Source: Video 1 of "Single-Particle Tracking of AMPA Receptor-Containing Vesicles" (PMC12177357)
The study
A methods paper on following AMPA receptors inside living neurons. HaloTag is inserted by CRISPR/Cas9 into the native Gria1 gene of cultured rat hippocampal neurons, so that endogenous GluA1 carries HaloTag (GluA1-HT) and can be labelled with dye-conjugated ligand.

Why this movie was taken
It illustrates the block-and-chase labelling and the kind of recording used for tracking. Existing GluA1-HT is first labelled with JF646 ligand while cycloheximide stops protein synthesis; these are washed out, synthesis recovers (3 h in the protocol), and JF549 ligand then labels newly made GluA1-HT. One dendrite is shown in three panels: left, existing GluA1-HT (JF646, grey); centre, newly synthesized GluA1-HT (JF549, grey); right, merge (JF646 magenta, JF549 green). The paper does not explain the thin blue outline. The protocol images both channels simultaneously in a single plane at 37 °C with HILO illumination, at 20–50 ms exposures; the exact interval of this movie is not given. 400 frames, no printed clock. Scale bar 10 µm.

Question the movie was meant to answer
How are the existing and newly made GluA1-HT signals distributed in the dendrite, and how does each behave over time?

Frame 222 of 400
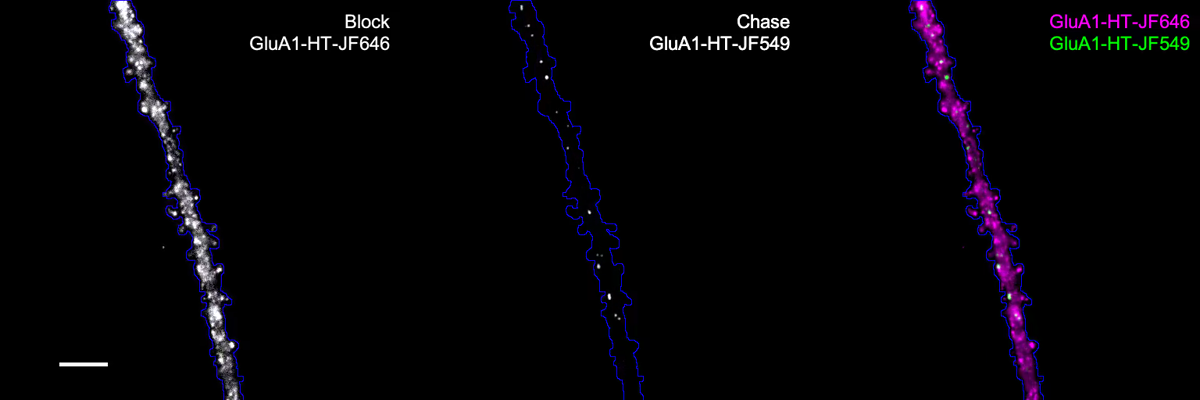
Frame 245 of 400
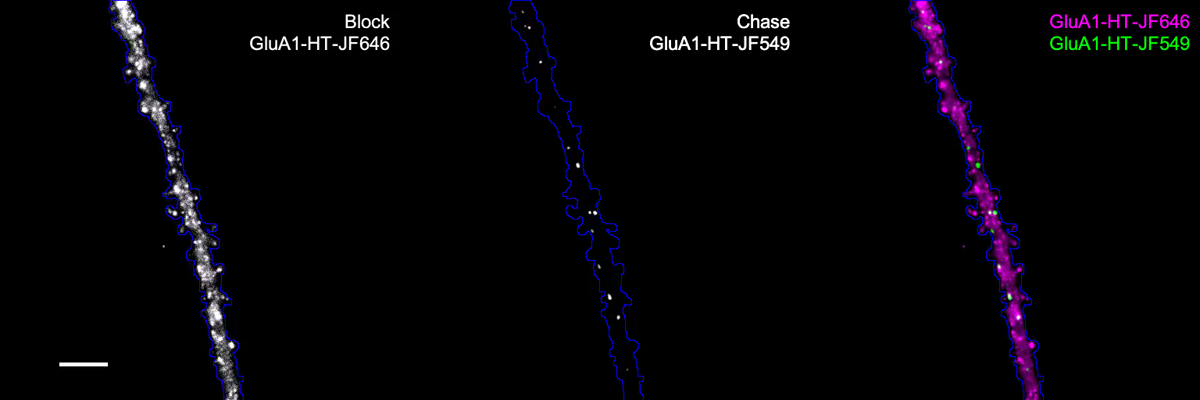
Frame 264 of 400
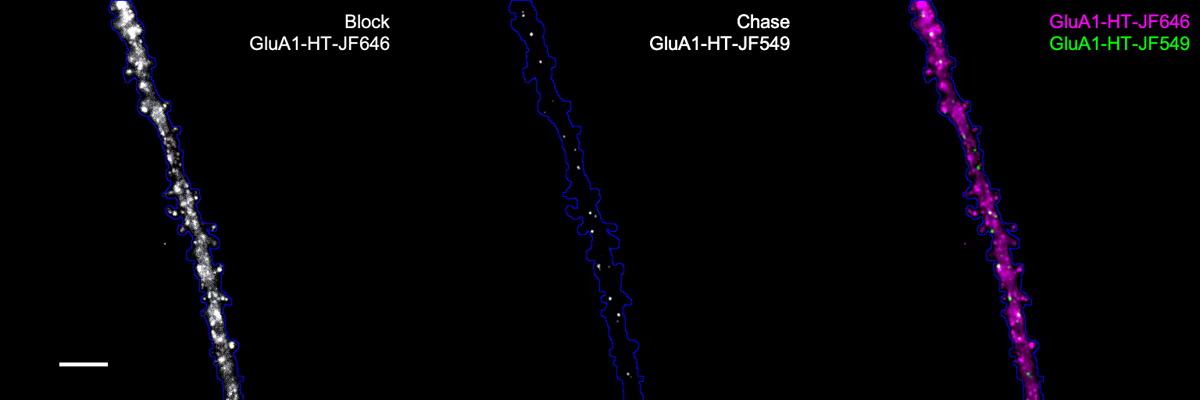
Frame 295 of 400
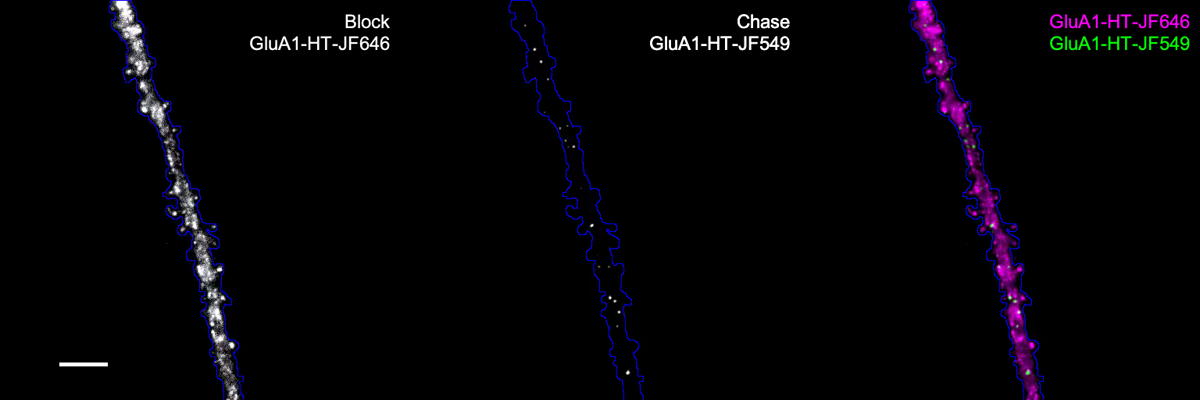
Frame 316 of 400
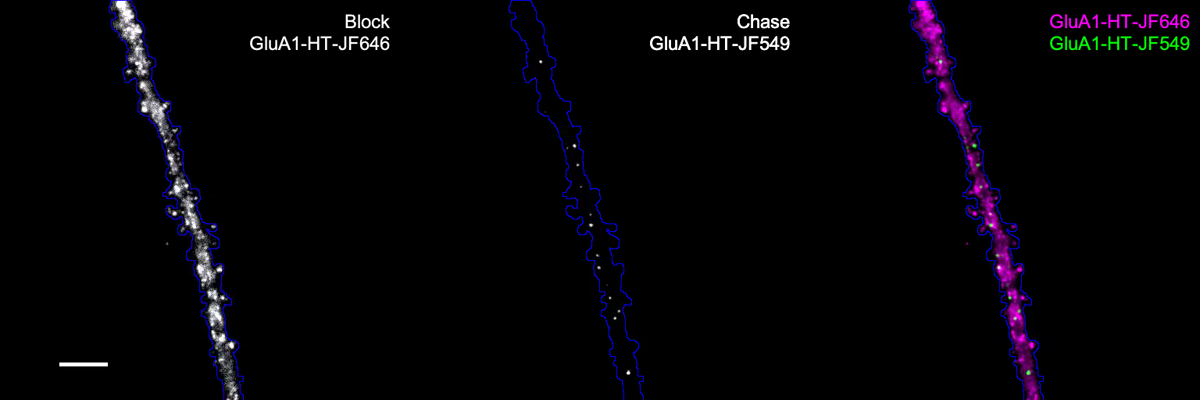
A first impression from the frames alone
Neighbouring spine heads lose existing GluA1 while other heads keep it. Seen: one head loses almost all its JF646 between about frames 200 and 280 and stays dark inside the fixed outline. A head nearly opposite is also weak from about frame 308. The bright head just below holds its signal, and total JF646 falls only about a tenth. Established: spine receptors can leave by lateral diffusion or endocytosis, and spines can tilt or retract. Inference: uniform bleaching does not explain such selective, sustained loss, and the grouping hints at a local change in the shaft or synapses. Local tilt in a single imaging plane is the strongest rival.

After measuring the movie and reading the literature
One spine fades; no proof neighbours fade together
One faint spine-like bump really does lose nearly all its displayed receptor signal, but 8 of 20 bumps scattered along this dendrite dim strongly, so a special local event is not supported, and movement through the single focal plane, though untested, is the likeliest cause.

What could not be tested comes first. Telling receptor loss from a spine leaving the focal plane needs a fill or z-stack; this single-plane movie has neither, and the paper has no second movie. The cause below is therefore inferred, for one dendrite.

Seen: of the two heads said to fade, one does. A faint protrusion on the left drops from about 50 display units to about 2. The loss holds in the merge panel, at all region sizes and when the region may follow the head. There is no drift or frame repetition to explain it. It starts near frame 80-100, earlier than reported, and slightly recovers by frame 400. It was dim from the start and ends at the display's black level, so how complete the loss is cannot be judged. The opposite head weakens by about a third and partly returns. The 'stable' head below is clipped at white.

The claim that neighbours fade together is not supported. Eight of twenty protrusion sites, scattered along the dendrite, end more than 40% dimmer; six of these eight pass that line if B and G are measured with movable regions. Around the fading protrusion, two of six nearby sites dimmed strongly and four did not. Losers are not nearest neighbours more often than chance (2 of 8, p = 0.82), and Moran's test is negative (p = 0.49). These tests are weak for small groups, with power 0.22 for a pair, so they exclude a large cluster but not a true pair. The pair's slow trends match (r = 0.85, p = 0.048, chosen after looking), but distant heads match equally and the match is ordinary once detrended.

On cause, the evidence is mixed. The fading protrusion and two others broaden while dim, as defocus predicts; two further heads narrow while dimming, which it does not. Some heads dim and come back, and some shift sideways. Six sites seemed to brighten, but several of those gains vanish with movable regions. Bleaching with display clipping may contribute, yet two unsaturated heads gain signal. I put movement through one thin plane at about 55%, real receptor or spine withdrawal at 22%, bleaching and clipping at 15%, a local coordinated event at 6%.

All source figures were opened. None plots spine signal over time; Figure 2B already shows this protrusion dim. The nearest opened study measures GluA1 exchange in single spines (PMC8143022). Nothing is established as new.

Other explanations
1) Real exit of existing GluA1 from A (diffusion, endocytosis, or spine retraction carrying receptor with it), about 22%. For: A fades in place; B and G dim while narrowing; GluA1 mobile fractions of 20-70% in culture are summarised in PMC8143022. Against: near-complete loss exceeds most mobile fractions; A partly returns and broadens first; no fill.
2) Uniform bleaching plus black-level clipping as the main cause, about 15%. For: A was faint and reached the floor; clipping or loss of haze could also narrow B and G; panel mean falls 7%. Against: unsaturated D and E rise (also with movable ROIs) while A falls 46 units; A recovers.
3) Local coordinated event (the first reader's grouping), about 6%. For: A-B slow-trend r = 0.85, surrogate p = 0.048, pair chosen after looking; H, also near A, is lost. Against: detrended r = 0.26 versus typical 0.22; distant G and S match A as well (0.85, 0.83); of the 6 other sites within 10 um of A, only B and H fell more than 40%, while C, D, E and F rose; losers have a loser as nearest neighbour in 2 of 8 cases (2.9 expected, p = 0.82); Moran p = 0.49. Limit: planted-cluster controls show power of only 0.22 for a pair and 0.52 for three sites, 0.93 for five. A true pair cannot be excluded this way.
4) Drift or frame errors, about 2%: none found.

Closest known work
Nearest opened: PMC8143022 (passages), GluA1 FRAP in single spines, mobile and immobile fractions. Same: receptor exchange differs from spine to spine. Differs: in vivo, overexpressed SEP-GluA1, DsRed fill, tens of minutes; no spontaneous loss reported in the passages read. Also opened: PMC11326776 (passages), same labelling and HILO at 20 Hz, but JF549 vesicles; no per-spine JF646 loss in the passages read. Abstracts only: PMC9328687 (endogenous GluA2 surface mobility), PMC7053173 (spine-head actin in seconds and AMPAR internalisation after stress), PMC3409177 (contents of individual synapses over time). Left as new: nothing established; at most one unexplained fading protrusion.

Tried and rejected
Drift and duplicates: none. ROI size, merge panel, movable ROI: A's loss stays; gains at C, F and N largely go. Moran and nearest-neighbour tests: no clustering, but planted-cluster controls show they are weak for groups of 2-3. Random-phase surrogates: borderline for A-B (p = 0.048, post hoc) and for a shared slow component across heads (PC1 41%, p = 0.049), so some common trend is possible; detrended: nothing special. Width test of defocus: A, D, M for; B, G against; E (a brightening head) widened; H unusable because the fit slid toward the shaft. Rigid roll: losers and gainers occur on both sides. Limits: 8-bit compressed video, unknown black level, saturation, hand-picked sites, one dendrite.

